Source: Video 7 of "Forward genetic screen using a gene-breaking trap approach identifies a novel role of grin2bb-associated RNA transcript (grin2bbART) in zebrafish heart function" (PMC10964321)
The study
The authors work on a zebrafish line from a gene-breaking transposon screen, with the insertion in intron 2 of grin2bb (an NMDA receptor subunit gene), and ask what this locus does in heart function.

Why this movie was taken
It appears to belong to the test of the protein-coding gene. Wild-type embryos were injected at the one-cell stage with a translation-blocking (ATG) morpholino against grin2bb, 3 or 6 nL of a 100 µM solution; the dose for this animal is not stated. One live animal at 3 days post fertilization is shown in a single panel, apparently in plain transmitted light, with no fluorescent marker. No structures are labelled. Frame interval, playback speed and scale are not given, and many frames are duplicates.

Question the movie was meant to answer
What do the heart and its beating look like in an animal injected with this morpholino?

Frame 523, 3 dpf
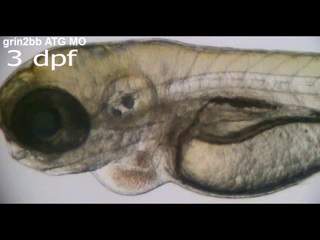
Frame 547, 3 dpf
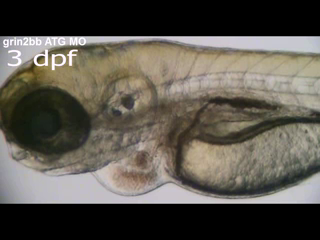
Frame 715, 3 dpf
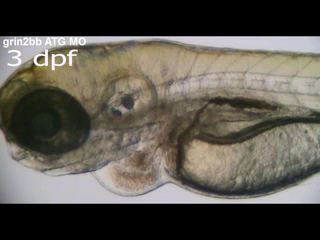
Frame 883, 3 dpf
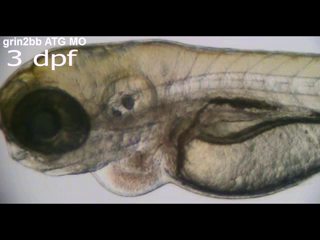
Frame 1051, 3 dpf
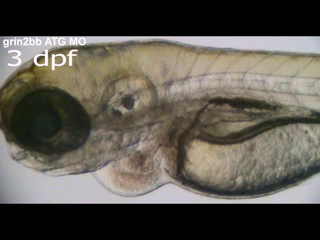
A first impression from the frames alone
Prolonged reversible standstill of both heart regions, with no escape beats. Frames: after some 25 regular beats, both regions stop together for about 570 movie frames (about 29 earlier beat intervals). No twitch, isolated ventricular beat or quivering appears, and coordinated beating then returns abruptly. Established: block between atrium and ventricle would leave the atrium beating, and backup pacemakers often rescue a heart whose lead pacemaker stops. Inference: two things may be wrong, failure to generate or release the impulse at the venous inlet and silence of every subsidiary pacemaker. The injected animal reproduces the kind of arrest the notes describe in the -/- larva, which bears on whether the coding gene is involved. Morpholino toxicity, anaesthetic, cooling or poor oxygenation are not excluded.

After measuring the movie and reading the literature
Heart stops for thirty beats, then restarts
In one morpholino-injected zebrafish larva the whole heart falls still for about thirty beat-lengths and restarts abruptly, the same stop-start the paper reports for its mutant, but the on-screen label names the morpholino that the paper says does not copy the mutant, so the label or the claim needs checking.

The tests that would settle this cannot be run here: there is no electrical or calcium record of this larva, no control-injected larva in the field, no second morphant and no confirmation of what was injected.

What is seen is sound. In one larva the heart beats 26 times at about 19.7 file frames, the last interval lengthens to 27, one weaker beat follows at frame 499, and the heart stops. Nothing beat-like happens until 1069, some 29 beat-lengths later. Motion over the ventral region falls to that of the yolk; over the upper region it stays slightly above, where blood is slowly moving. A very small or brief twitch between sampled frames is not excluded. Blood pools meanwhile: the inlet reddens and both heart regions darken, clearing after restart. The file is not frozen.

Both regions stop and restart together, which excludes atrioventricular block. Sinus arrest is the best explanation, but it is inferred: the paper found no calcium signal during mutant pauses, and that is an analogy. 'Silence of every subsidiary pacemaker' describes the outcome, not a proven second defect. Anaesthetic or mounting as sole cause is less likely, because one wild-type larva beside a pausing mutant never stops, yet this morphant has no such neighbour, and pauses occur in about a tenth of 2 dpf embryos in another study of edited fish.

The event is not new in kind. The paper describes 10 s to one minute stops in the mutant and like arrhythmia in grin2bbART morphants, movie SM5. Two of the eight other movies, both taken as mutant, show it; two further clips that look mutant do not, one too short to tell. The heart returns faster in this movie and in Video8, but not in Video1 by peak count, so I do not generalise.

What remains is the label. It reads 'grin2bb ATG MO', while the text says this morpholino does not resemble the mutant. The calcium movies SM6 and SM7 seem to be Videos 8 and 9, placing Video7 at SM5, the ART morphant, and by eye the larva resembles the ART panel of Fig S9 more than either ATG panel. Against this, the overlay is plain, each S9 group shows one still, and the numbering is imperfect. I put a caption slip at about 55%, a true ATG morphant at 30% and another animal at 15%. Until the authors confirm the oligonucleotide, this movie should not be used as evidence that loss of the grin2bb protein stops the heart.

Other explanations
1. Label correct, true ATG morphant (about 30%). For: printed label. Against: text says ATG MO 'did not resemble' bh-/-; appearance unlike both S9 ATG panels. Gene loss and off-target toxicity would not be separable.
2. Another animal, mis-captioned, e.g. bh-/- (about 15%).
3. Anaesthetic, mounting or hypoxia as sole cause (15-20%, independent of label). Methods give '4 mg/mL Tricaine', far above the 168 mg/L standard larval dose (abstract); perhaps a stock strength. Against: the +/+ larva beside a pausing -/- keeps beating (n=1). For: no same-field control here.
4. Background pauses: at 2 dpf 10.3% of 2 dpf embryos in a CRISPR screen paused and 9.5% had arrests >2 s within 30 s; gene-edited fish, so not a clean wild-type rate. Not excluded with one animal.
5. Vagal reflex arrest: untested, not excluded.
6. Excitation without contraction: untested here; unlikely by analogy with mutant calcium silence.
7. Atrioventricular block: excluded mechanically, both regions stop.
8. Frozen or spliced frames: excluded.

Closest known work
Nearest: PMC10964321 (source, opened): same 10-60 s reversible standstill in bh-/-, and like arrhythmia in ART morphants. Left as new: only the conflict between this movie's ATG label and the text, plus the faster return.
PMC7367351 (opened in passages): hcn4 editing raises odds of sinoatrial pauses and arrests (>2 s) in 2 dpf zebrafish; same kind of event, different genes.
PMC9642998 (opened in passages): gene-break lines with sinus arrest including dnajb6; adult ECG.
PMC3473062 (opened in passages): zebrafish lacking Isl1 have pacemaker-related rate defects; Isl1+ cells ring the venous inlet.
Abstract or opening only: PMC7785991 (MCU mutant resembling sinus arrest); PMC11318722 (anti-NMDAR encephalitis with sinus arrest); PMC9502958 (grin2B-/- zebrafish behaviour).

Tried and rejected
Frozen or duplicated frames (rejected). Drift or focus (rejected: sub-pixel shifts, yolk and ear steady). Hidden beats (ratio, PCA, kymograph: none convincing, limits stated). AV block (rejected). Faster return as a general rule: withdrawn; Video1 spectra suggested 17.9 to 15.8 but had several close peaks, and peak counting showed no change. Time scale: no frame rate given; at an assumed 25 fps the pause is ~23 s, within the paper's range, but Video1 sampling may alias. Chamber order at restart: not resolvable. Identity with the Fig S9 ART larva: not claimed. An attempt to view Video9 frames failed.

